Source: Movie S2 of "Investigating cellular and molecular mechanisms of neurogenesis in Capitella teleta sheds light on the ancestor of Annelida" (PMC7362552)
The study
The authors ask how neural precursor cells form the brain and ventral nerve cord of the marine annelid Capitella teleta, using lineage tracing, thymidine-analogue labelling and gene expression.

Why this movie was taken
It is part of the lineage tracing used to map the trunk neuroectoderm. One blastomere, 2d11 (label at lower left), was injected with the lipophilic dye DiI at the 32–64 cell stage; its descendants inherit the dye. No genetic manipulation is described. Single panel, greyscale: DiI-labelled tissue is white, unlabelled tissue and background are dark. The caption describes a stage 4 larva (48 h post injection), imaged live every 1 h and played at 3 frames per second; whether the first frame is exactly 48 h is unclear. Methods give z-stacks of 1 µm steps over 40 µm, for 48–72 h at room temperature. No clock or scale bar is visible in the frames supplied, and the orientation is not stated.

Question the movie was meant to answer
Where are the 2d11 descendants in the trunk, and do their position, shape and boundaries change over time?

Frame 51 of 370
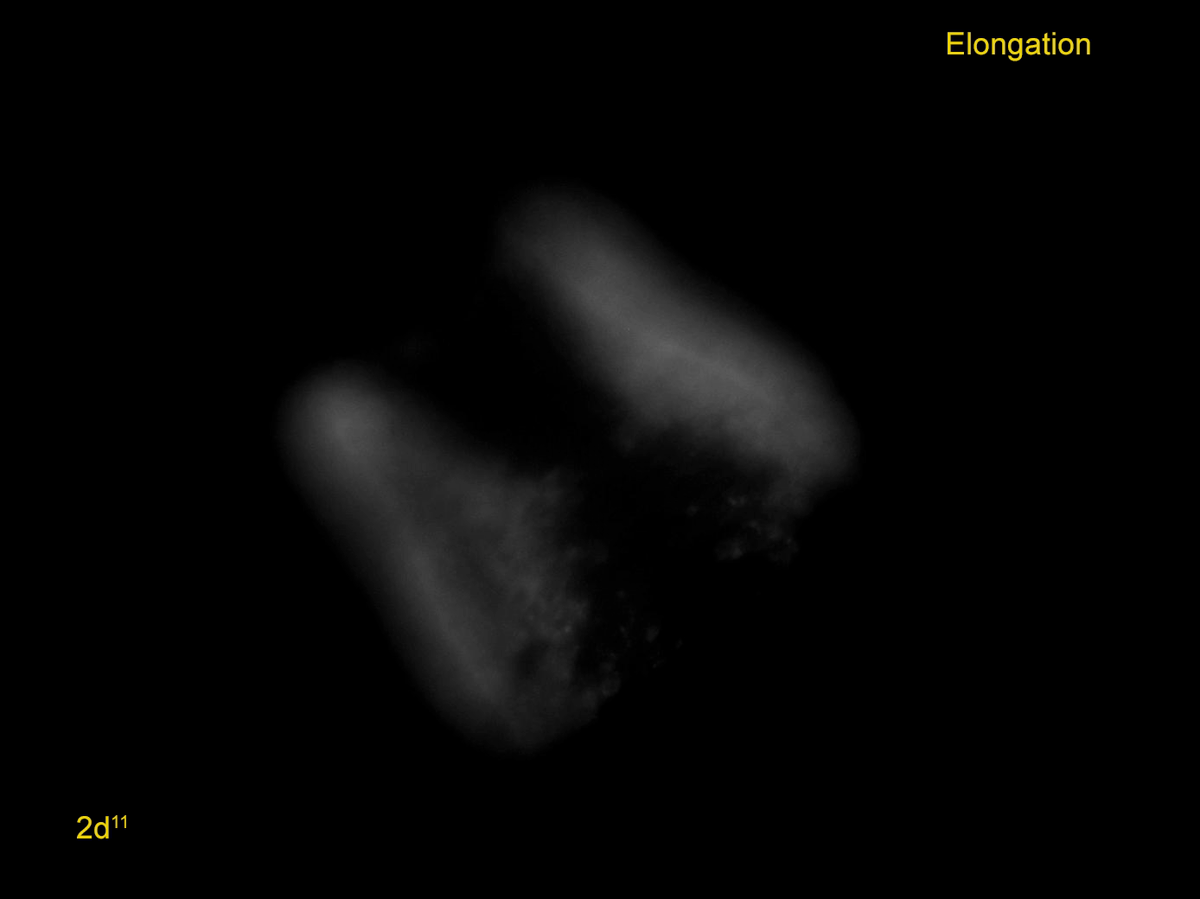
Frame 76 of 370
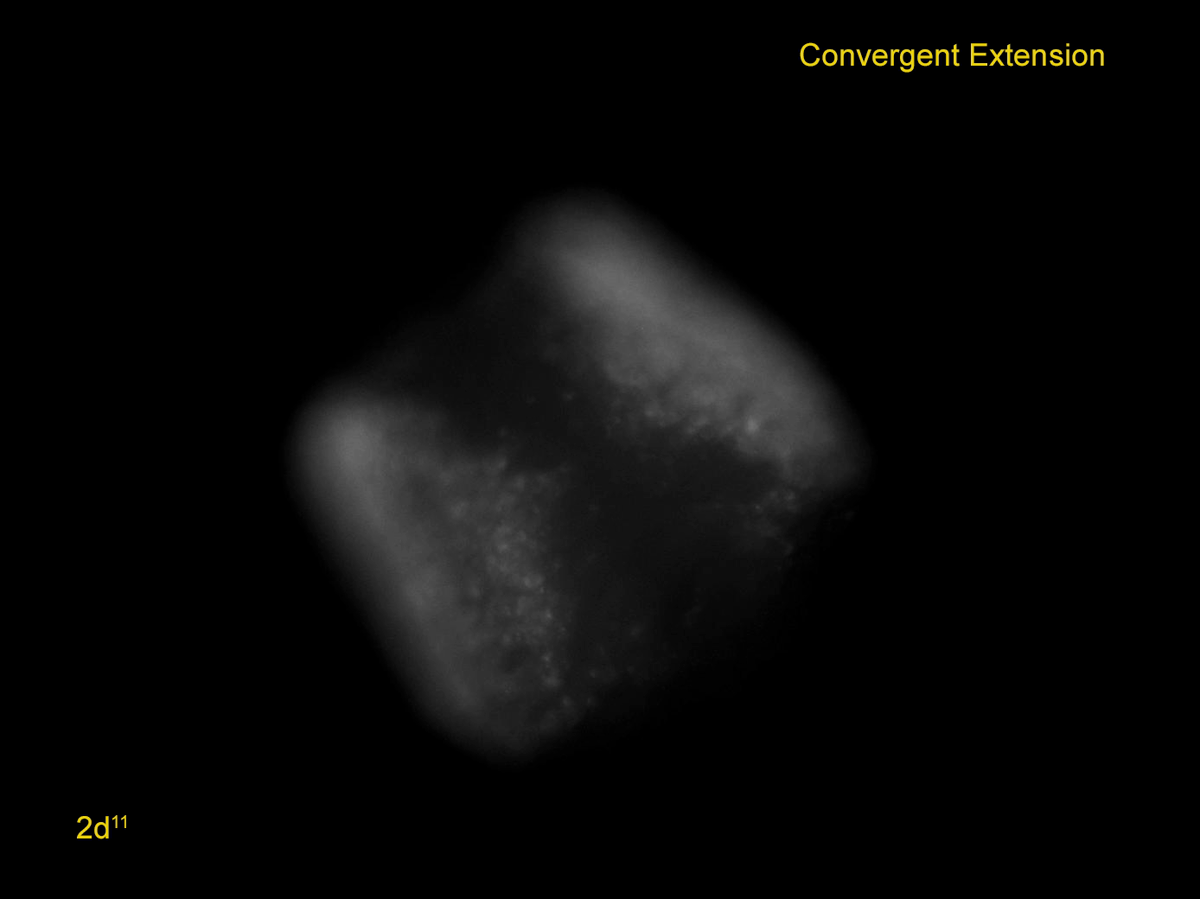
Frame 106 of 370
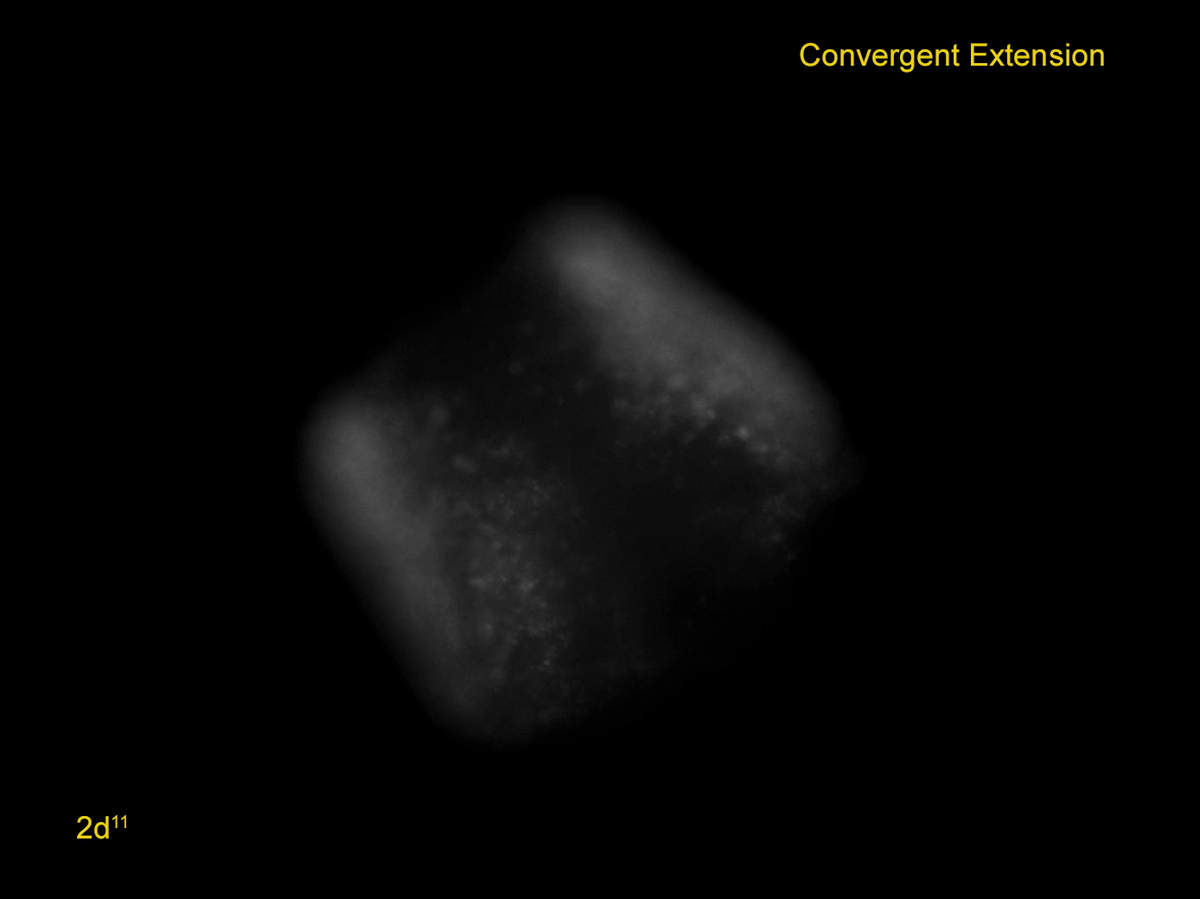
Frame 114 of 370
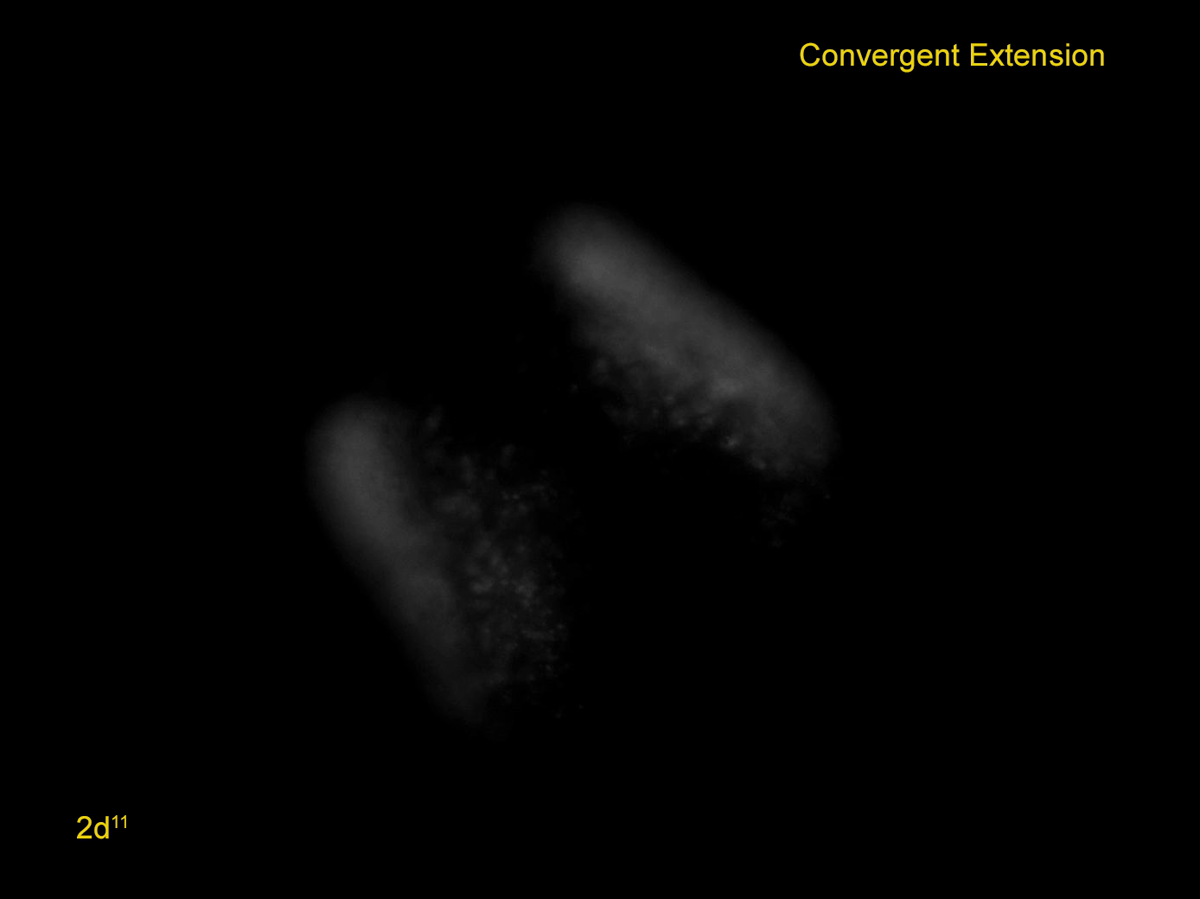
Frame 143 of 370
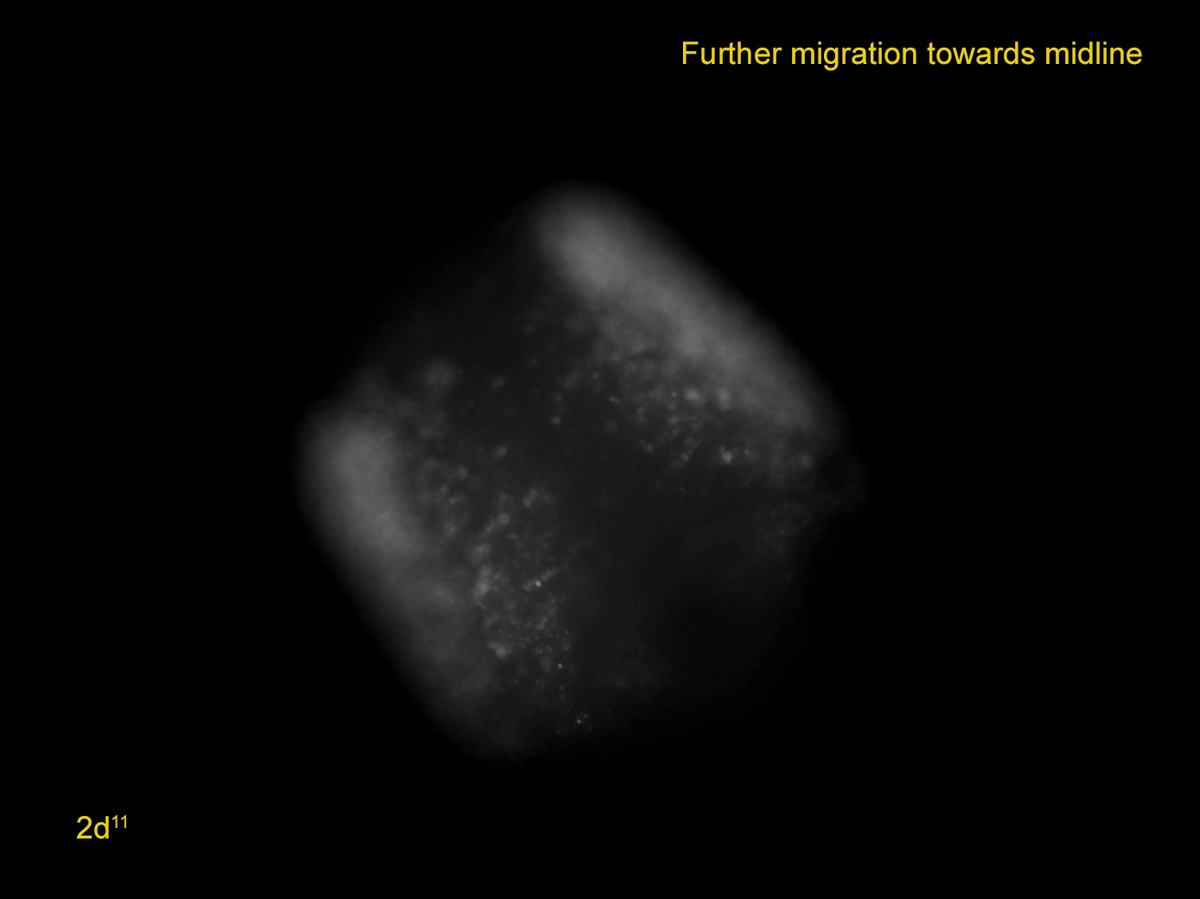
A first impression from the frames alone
The coherent 2d11 medial sheet appears to break into grains as an anterior-to-posterior progression. Seen: separated grains first appear near the loose-cell end of each flank (frames 51-76). They are then found progressively farther along the margins toward the opposite end (frames 94-106), and by frames 135-143 they occupy most of both medial domains. My notes recorded the graininess but not this order. Established: annelid trunk development, including neurogenesis, generally runs anterior to posterior. Inference: the front could mark where ectodermal cells disperse, mix with unlabelled neighbours or ingress as neural precursors, giving a live readout of a maturation wave. A slow tilt that brings successive levels into focus would look similar.

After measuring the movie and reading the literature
Dye grains appear; front-to-back wave not shown
In a live worm larva the dye-marked skin on both sides of the trunk turns from smooth to speckled over about a day, but a clear head-to-tail order appears on only one of the two sides, where it coincides with the tail end going out of focus and with uneven display brightness, so it is not evidence of a wave of nerve-cell maturation.

The test that would settle this, scoring grain at matched depth in raw z-stacks, cannot be run from the movie. What follows rests on two larvae.

The first reader saw the dye-labelled 2d11 sheet break into grains, starting at the probably anterior end, and suggested a live wave of neural maturation.

The grains are real. The movie has 59 distinct images. Fine-scale contrast, measured so that additive brightness shifts do not matter, rises 1.7-5.3 fold in five of six axial bins on both flanks. The scorable flank of Movie S1 also becomes grainy. The paper's fixed larvae show 2d11 as a coherent patch at 48 hours and speckles at 72.

The order is clear on only one of two flanks, and on neither scoring band of Movie S1, where it is nearly flat and later reverses. On the clear flank it does not begin from smooth tissue. Posterior and middle grains present at frame 43 are gone one time point later, as the posterior outline widens from about 30 to 40 pixels. The frames also carry a black level that jumps by up to 32 grey levels. Once that is matched, the posterior grains return by frames 76-89, together with the sharper outline, rather than advancing slowly to frame 118. With elapsed time controlled, grain falls as blur rises in three of three left posterior bins and four of four bins in Movie S1.

Several results go against a pure focus account. The right flank blurs at the same step, yet its grain changes do not follow blur step by step in any of three posterior bins, and only one shows a clear time-controlled link. The left order spans about 17 hours. Uniform artificial blur removes anterior grains too, so the real blur must have been mainly posterior. Both measures depend on contrast and may share error. A modest biological gradient is therefore open (about 30%).

The neural reading is the weakest. Fixed 2d2 larvae, whose clone makes neurotroch, telotroch and pygidium, are also speckled at 72 hours. Fixation itself makes the label patchier, so this is suggestive rather than a live control. Trunk Ct-ash1 at stage 4 is confined to one or two cells. Ingression was not measured. Anterior-to-posterior trunk neurogenesis is already reported from EdU and gene expression.

Verdict: a real, ordinary-looking coarsening of label, with an apparent front best explained by focus and display changes (about 55%). The cause of the coarsening is untested.

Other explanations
1. A true anterior-to-posterior tissue progression (mixing with unlabelled cells, or dye dilution by growth), partly masked by focus: about 0.3. For: left half-rise order; right-flank posterior bins stay less grainy with little link to blur; Capitella trunk neurogenesis runs anterior to posterior. Against: clear on 1 of 2 flanks, flat then reversed in S1; early posterior texture on the left.

2. Neural precursor ingression causing the grains: about 0.05. Against: fixed 2d2 larvae show speckling in neurotroch and pygidium at 72 hpi; trunk Ct-ash1 at stage 4 is limited to 1-2 cells behind the mouth. Caveat: the Fig 2 legend says label becomes patchier after fixation, so the 2d2 comparison is suggestive, not a live control. Ingression was not measured.

3. Medial migration carrying tissue into the focal depth in axial order: a variant of the best explanation; fits the persistently blurred lateral and posterior lumps.

4. Phototoxicity or labelled debris: about 0.1. Larvae that were not filmed are also speckled at 72 hpi, but fixation may contribute there.

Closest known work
Nearest: PMC7362552 (source, opened). Same clones; shows coherent-to-speckled 2d11 label in fixed larvae and A-P neurogenesis by other markers. What is left as new: only the live timing of the coarsening, and an unproven axial order on one flank.

PMC5539756 (opened): Capitella VNC develops anterior to posterior, with Ct-ash1 and Ct-ngn changing in that order. Same direction, but gene expression and mostly later stages.

PMC2949861 (opened by keyword): Capitella DiI fate map; the search matched only the injection method.

PMC10353338 (opened): DiI in cultured human cells is punctate on day 0 and more uneven on day 3. Similar dye behaviour, very different cells.

PMC4498530 (abstract only): Capitella nervous system development.

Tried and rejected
Local contrast in an intensity mask depended on black level; replaced by offset-free amplitude and gap-matched counts. A fine/coarse energy ratio mixes grain with focus. Offset-free edge blur was noisy per time point: group means for posterior bins rose then fell on the left, but barely changed on the right. Simple blur-grain correlations were confounded by time, so partial and step correlations were added; these weakened the right-flank case and left bin 2. Grain size could not separate cells from dye spots. In S1 a fixed region was used while the animal turned, so late order is not interpretable.

